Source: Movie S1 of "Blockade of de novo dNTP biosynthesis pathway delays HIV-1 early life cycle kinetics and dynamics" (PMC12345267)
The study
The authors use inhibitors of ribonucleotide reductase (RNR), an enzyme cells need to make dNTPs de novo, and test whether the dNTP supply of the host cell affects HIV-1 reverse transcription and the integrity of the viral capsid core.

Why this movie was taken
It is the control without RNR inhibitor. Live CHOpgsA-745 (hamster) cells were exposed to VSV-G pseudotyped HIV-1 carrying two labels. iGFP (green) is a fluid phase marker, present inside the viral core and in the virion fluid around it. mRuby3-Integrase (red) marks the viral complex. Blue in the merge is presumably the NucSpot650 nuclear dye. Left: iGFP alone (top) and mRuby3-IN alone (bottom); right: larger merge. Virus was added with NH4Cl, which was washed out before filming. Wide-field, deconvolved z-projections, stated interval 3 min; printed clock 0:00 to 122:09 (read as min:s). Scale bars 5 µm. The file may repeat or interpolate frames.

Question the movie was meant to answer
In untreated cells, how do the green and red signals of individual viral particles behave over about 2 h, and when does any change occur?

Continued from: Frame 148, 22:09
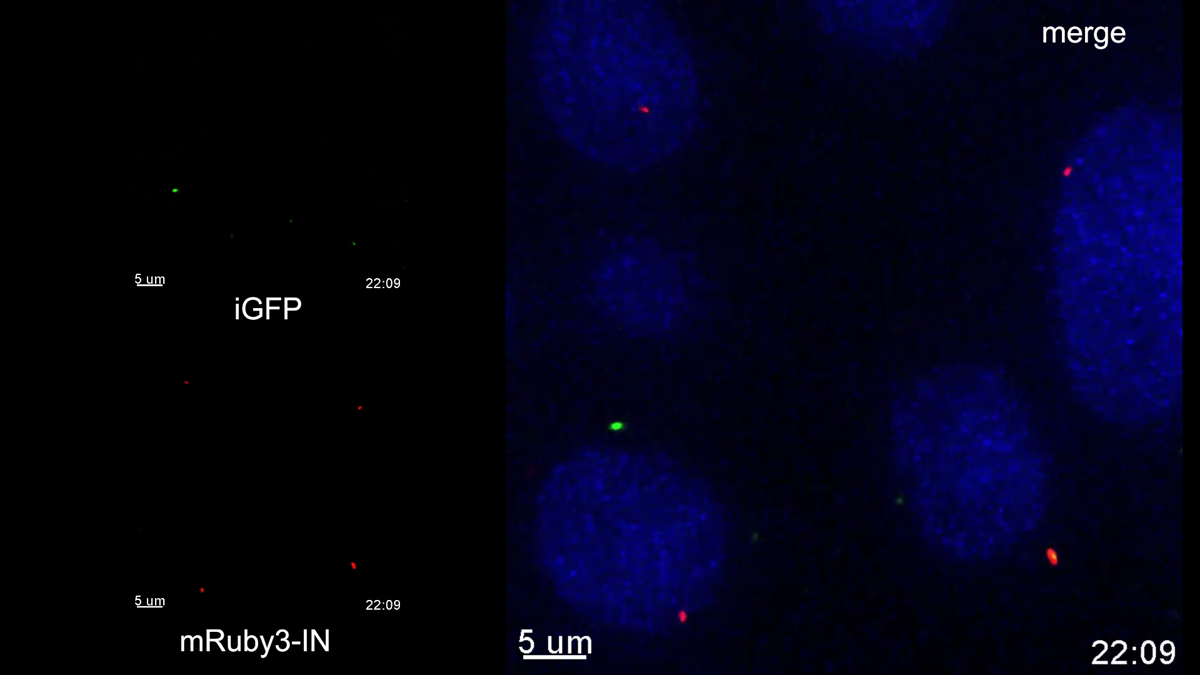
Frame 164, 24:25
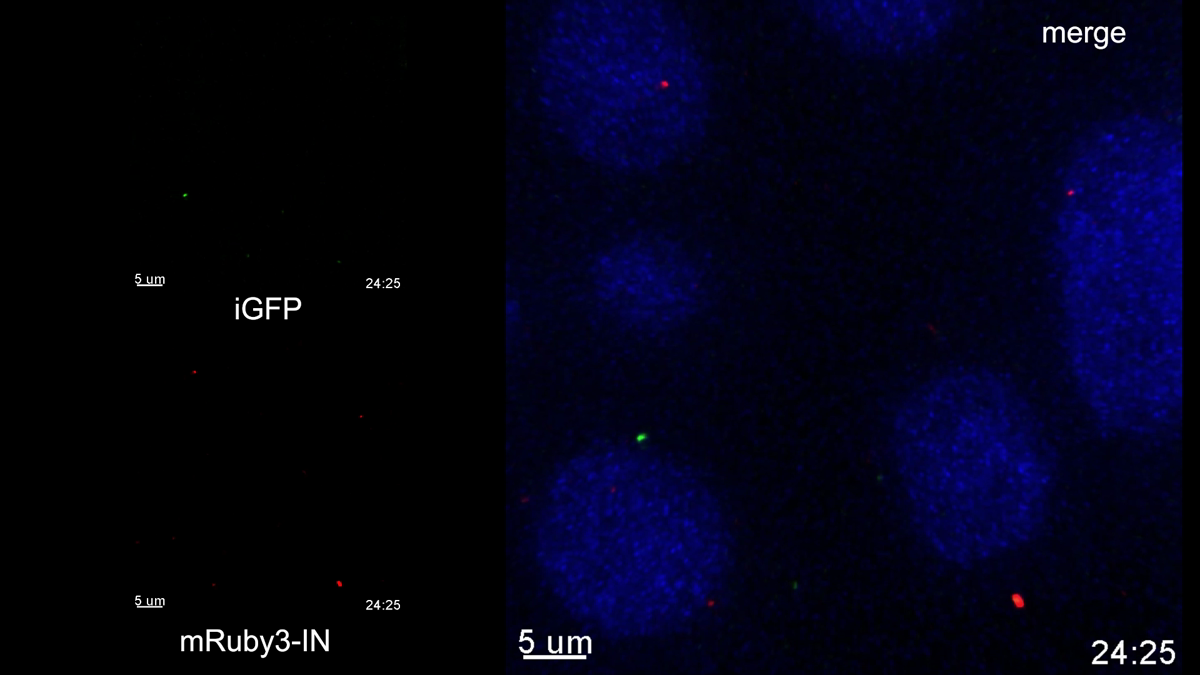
The double-labelled complex may be losing iGFP again, but its core has not clearly emptied. The scene repeats until at least 23:03. By 23:31 the complex lies about 4 µm farther below the lower-right nucleus, with strong mRuby3-IN and only faint coincident iGFP. Its steady mRuby3-IN makes simple defocus a weaker explanation, and late fusion or a partial core breach would fit. However, a similar dip at 17:37 was followed by recovery, so one dim time point cannot date a release.

The bright iGFP-only particle moves about 2 µm to the lower-left nucleus's rim, somewhat smaller but still bright, so it is probably unfused.

The mRuby3-IN complex at the large nucleus stays within about 1 µm of its earlier place at the edge after allowing for drift, while others move 2–3 µm. That gives a first hint of nuclear-envelope association, not import. Faint mRuby3-IN spots newly visible near the two lower nuclei have probably come into focus.

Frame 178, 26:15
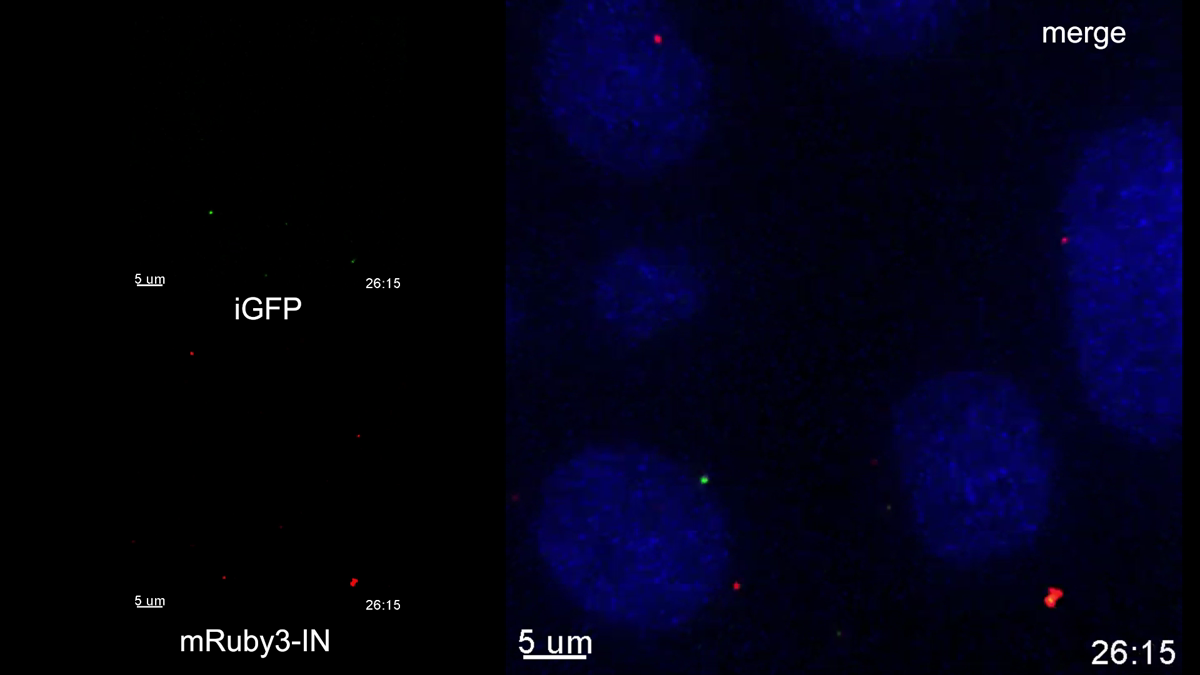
The double-labelled object still holds iGFP at 26:15, so the dimming at 24:25 is not established as core opening. The scene repeats until at least 25:47; the object then lies about 3 µm farther along below the lower-right nucleus, with clearer coincident iGFP. Its mRuby3-IN has nearly doubled and is now lobed, with iGFP mainly in one lobe. Two complexes side by side would explain this, perhaps including the neighbour lost at 20:20, though movement during acquisition remains possible. The clearer iGFP could therefore have come into focus, or arrived with the second complex, so it does not prove that the original core stayed closed.

The mRuby3-IN complex at the large nucleus shifts about 3.5 µm along its edge, too far for stable docking, so the earlier hint of nuclear-envelope attachment weakens. The complex over the upper-left nucleus also moves about 3.5 µm, again arguing against chromatin attachment.

The bright iGFP-only particle travels about 6 µm around the lower-left nucleus without obvious loss, probably an unfused virion carried in an endosome.

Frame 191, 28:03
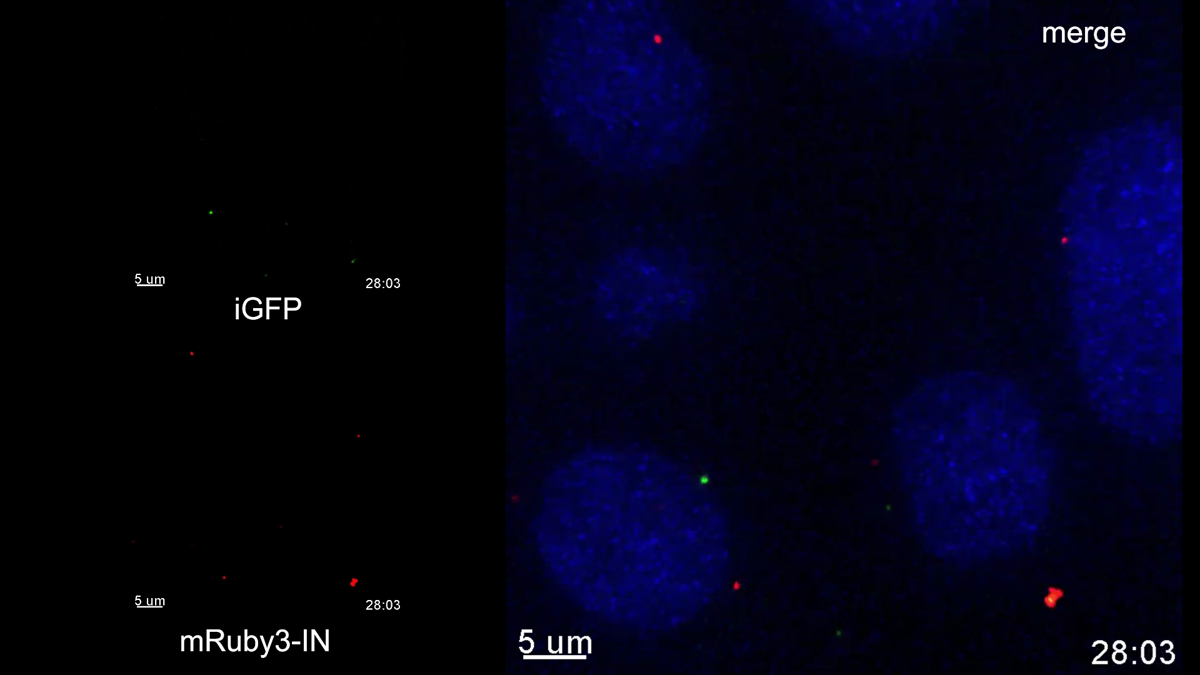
The viral complexes take no new step that can be resolved between 26:15 and 28:03. The lobed double-labelled complex below the lower-right nucleus keeps the same outline, with its iGFP still mainly in one lobe. The iGFP-only particle at the lower-left nucleus and the mRuby3-IN complexes at the large and upper-left nuclei all hold their places. Particles that had just moved 3–6 µm would hardly all stop together, and the chromatin pattern is also unchanged, so this is most likely the 26:15 time point repeated.

The interval therefore cannot show that the two lobes are separate complexes travelling together, or that the remaining iGFP is stably enclosed. Two faint spots, beside the lower-right nucleus and farther below, looked weakly double-labelled at 26:15 and now appear iGFP-only. Because they do not move and the change is gradual, this is probably image encoding, not loss of integrase from a complex.

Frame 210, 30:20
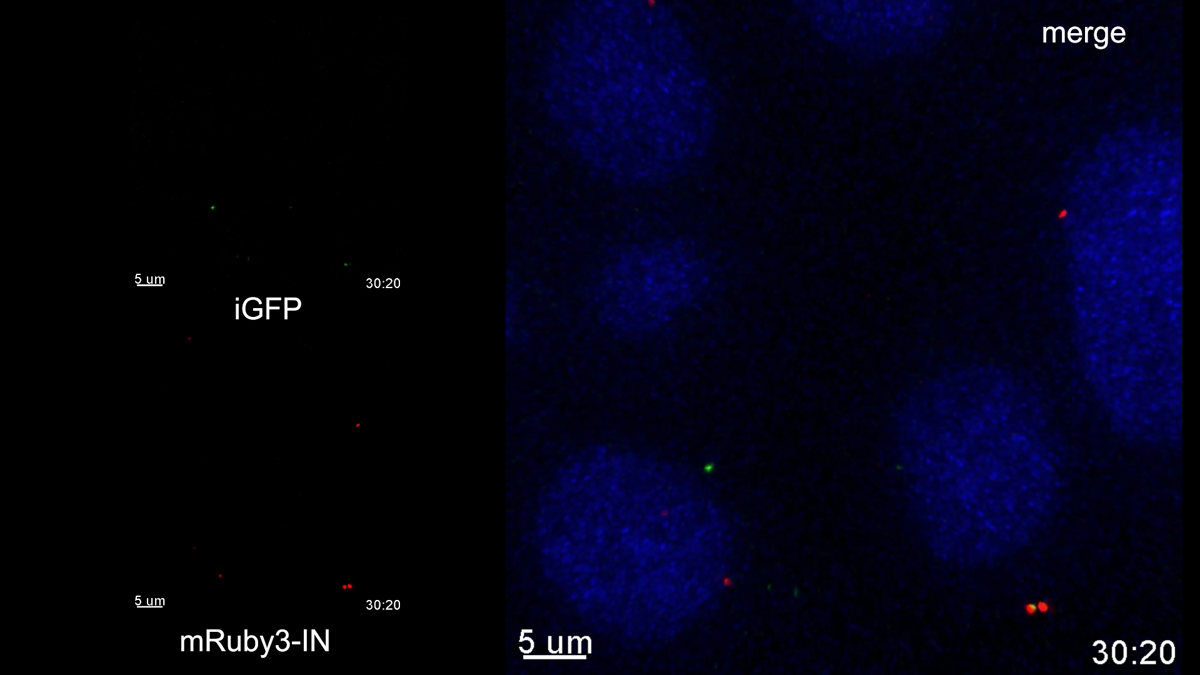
The double-labelled object below the lower-right nucleus is probably two viral complexes, and only one of them clearly holds iGFP. The scene repeats until at least 28:31. By 29:25 the lobed shape has resolved into two similarly bright mRuby3-IN spots about 1 µm apart, with iGFP in just one, and this time point then repeats to 30:20. Motion during acquisition could still duplicate one complex, but the unequal iGFP makes that less likely. The iGFP-poor partner may have lost its core contents earlier or never packaged enough. Since an unresolved partner could have supplied much of the mRuby3-IN, its steadiness at 24:25 was a weaker argument against defocus than I suggested.

The mRuby3-IN complex at the large nucleus slides about 2 µm along its edge and brightens, again without stable docking. The likely match over the upper-left nucleus moves about 3 µm. The bright iGFP-only particle shifts about 1 µm and keeps its iGFP, so it is probably still unfused.

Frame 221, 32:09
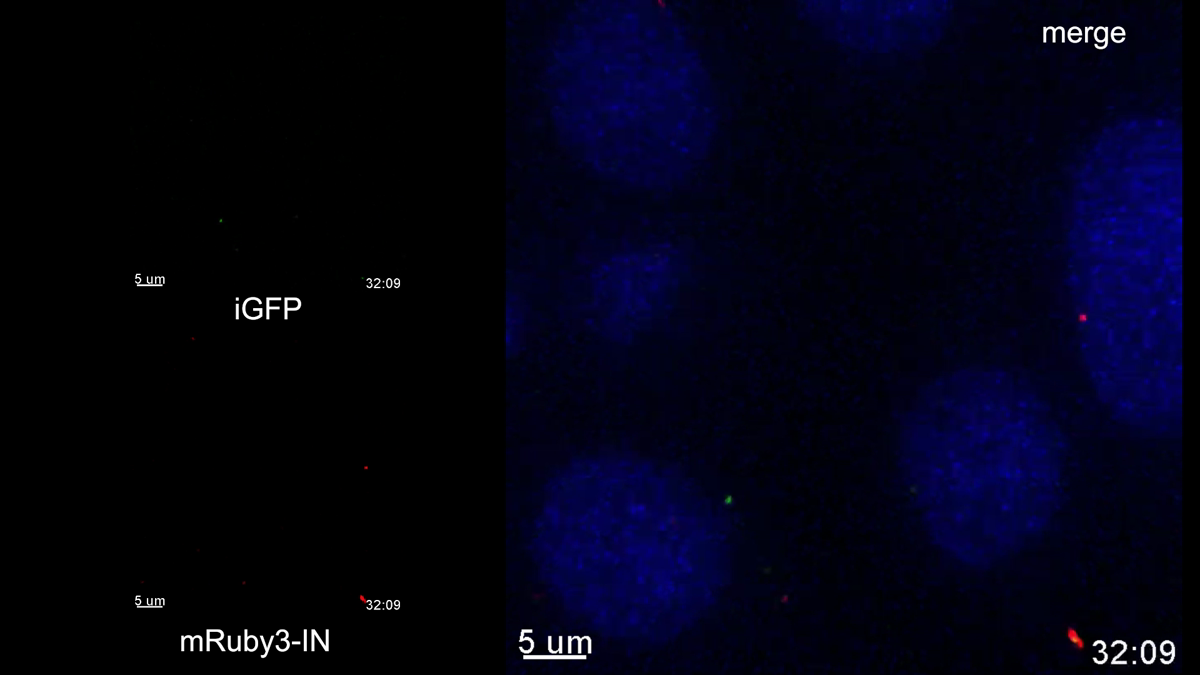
The two mRuby3-IN complexes below the lower-right nucleus are probably still travelling together, perhaps in one endosome, and one of them still holds iGFP. The scene repeats until at least 31:42; at 32:09 the pair lies about 3.5 µm farther from the nucleus as a single elongated, lobed signal. They may have drawn closer, or moved during z-stack acquisition. In the merge, iGFP sits in one part of this signal, with a peak only slightly lower than at 30:20, while the rest is mainly mRuby3-IN. This keeps the unequal pattern seen when the two were apart, so neither late fusion nor core opening is needed here. The bright iGFP-only particle and the faint one at the lower-right nucleus dim while chromatin loses its fine texture, so focus or image encoding probably accounts for those losses.

If it is the same object, the mRuby3-IN complex at the large nucleus has moved about 8–9 µm along its border and now overlies the rim. That distance fits cytoplasmic transport and argues strongly against stable docking; the overlap does not establish import. The iGFP-only particle moves 2–3 µm and keeps visible iGFP, so its complete release is not supported.

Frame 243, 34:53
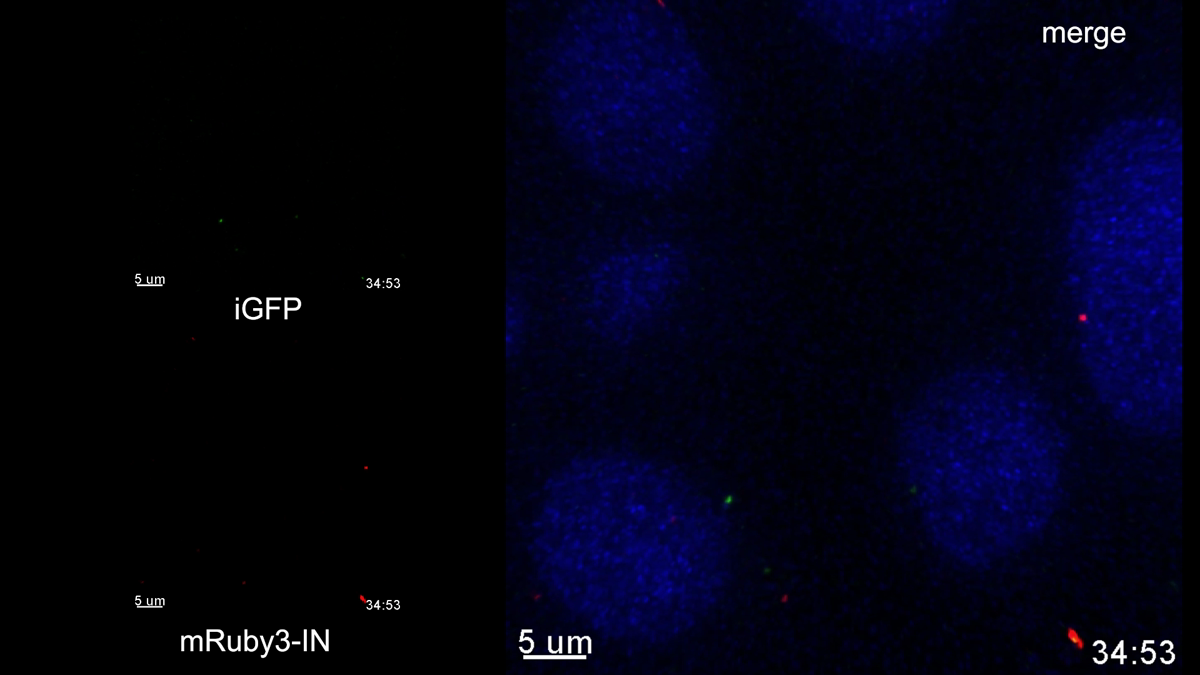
The viral complexes show no new step between 32:09 and 34:53. The mRuby3-IN pair far below the lower-right nucleus keeps the same elongated, lobed outline, the mRuby3-IN complex stays on the large nucleus's rim, and the iGFP-only particle stays just outside the lower-left nucleus. Since complexes had just moved 2–9 µm and chromatin keeps its pattern, this is most likely one time point repeated, so it does not show docking at the rim or stable travel as a pair.

Fine chromatin texture and the faint iGFP beside the lower-right nucleus return without movement, so their dimming at 32:09 was probably image encoding rather than focus or release. The pair keeps its iGFP in one part of the signal at the same strength, so there is no evidence of core opening, but a repeated time point cannot show that this core is staying closed. A faint mRuby3-IN spot becomes discernible over the lower-left nucleus, probably for the same encoding reason; in a z-projection it is not evidence of import.

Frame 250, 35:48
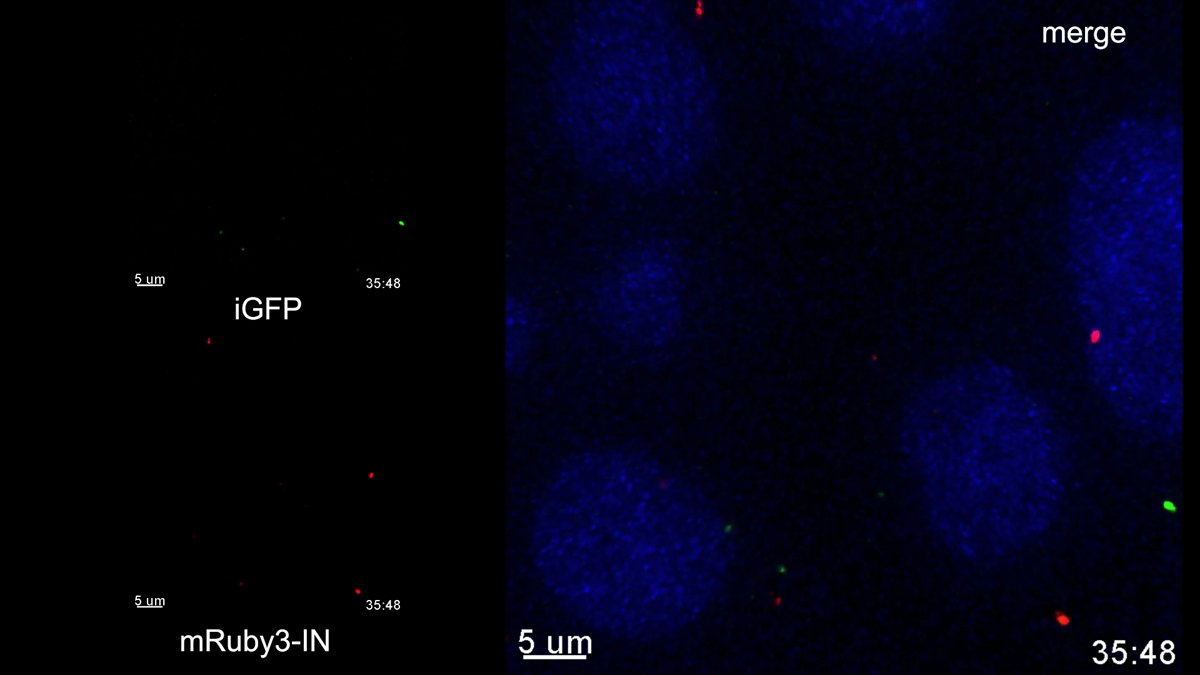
The complex that had kept iGFP in the mRuby3-IN pair may now have opened its core: the pair's peak iGFP falls to about a third of its 34:53 level while mRuby3-IN stays bright. The pair moves nearly 2 µm back toward the lower-right nucleus and looks compact, with weak coincident iGFP. Late fusion or partial release could also explain the fall, and so could a change in focus or the iGFP-bearing partner separating, since two complexes are no longer resolved. Complete emptying is not supported.

The iGFP-only particle beside the lower-left nucleus is also dimmer, about 2 µm from its previous place, as fusion would predict if some iGFP remains in the core. However, a nearby faint iGFP particle is brighter, so exchange of identities or a change in focus remains possible.

A bright iGFP-only particle has appeared to the right of the lower-right nucleus. A virion cannot regain lost iGFP, so this is probably an unfused one entering the field or focal range, and general bleaching is unlikely.

The mRuby3-IN complex at the large nucleus brightens and shifts nearly 2 µm, staying just inside the projected rim. Continued rim contact is suggestive, but establishes neither docking nor import. This new time point, first seen at 35:20, repeats through 35:48.

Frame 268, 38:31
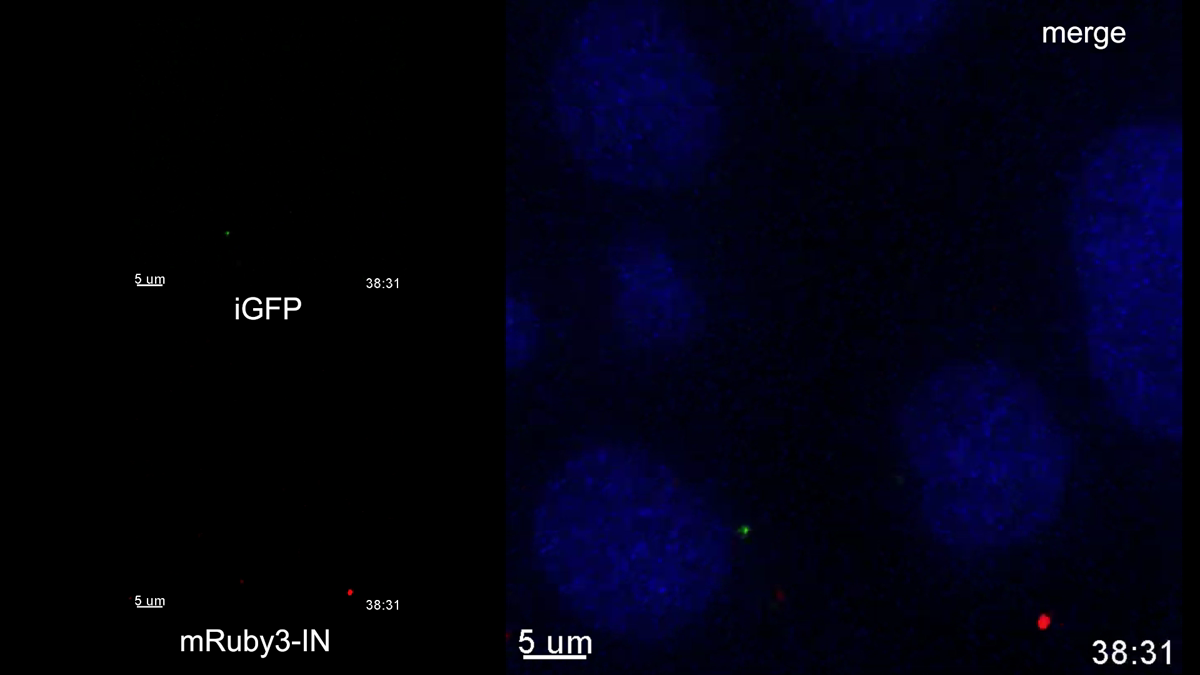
The most informative change is that mRuby3-IN complexes vanish along with an iGFP-only virion, which points to particles leaving the focal range or field rather than to synchronized fusion. The scene repeats until at least 38:04. By 38:31 the bright iGFP-only particle right of the lower-right nucleus is gone, but so are the mRuby3-IN complexes at the large nucleus's rim and above the upper-left nucleus. Core opening should not remove integrase so abruptly. The rim complex's loss also weakens the 35:48 hint of lasting rim contact.

The mRuby3-IN pair shifts about 1.5 µm and becomes a single compact spot without detectable iGFP. Both cores may have emptied, but earlier dips recovered, and smoother chromatin suggests that focus or encoding is hiding weak signal again.

Beside the lower-left nucleus, one iGFP-only spot is brighter than either was at 35:48, and its neighbour is missing. Released GFP cannot return, so the fluid release I suggested at 35:48 now has weaker support.

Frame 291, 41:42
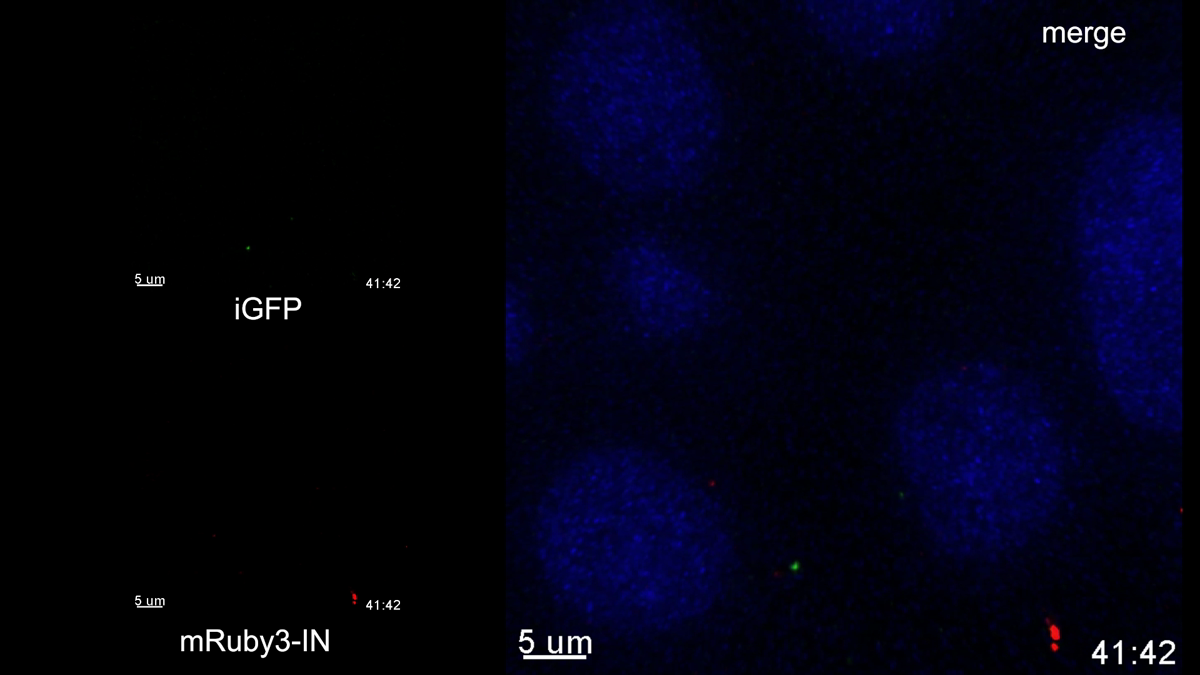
The pair of mRuby3-IN complexes below the lower-right nucleus keeps only a trace of iGFP, which would fit core opening in the complex that had retained it. The scene repeats until at least 40:48. When fine chromatin texture returns during that repeat, only a trace of iGFP emerges with the pair, so encoding does not hide much. By 41:42, in a time point first seen at 41:15, the trace is similar: about one-sixth of the peak signal at 30:20, although mRuby3-IN is undiminished. It is still above the iGFP view of other mRuby3-IN complexes, so complete emptying is not shown. Late fusion, focus or bleaching remain possible, although other iGFP particles remain visible.

The pair has moved only about 1 µm and is drawn out into lobes again. This suggests that two complexes persist together, or that they moved during acquisition.

The bright iGFP-only particle travels about 5 µm away from the lower-left nucleus without obvious loss, probably still unfused. Weak mRuby3-IN spots appear near both lower nuclei; their arrival is unseen, and contact in projection is not import.

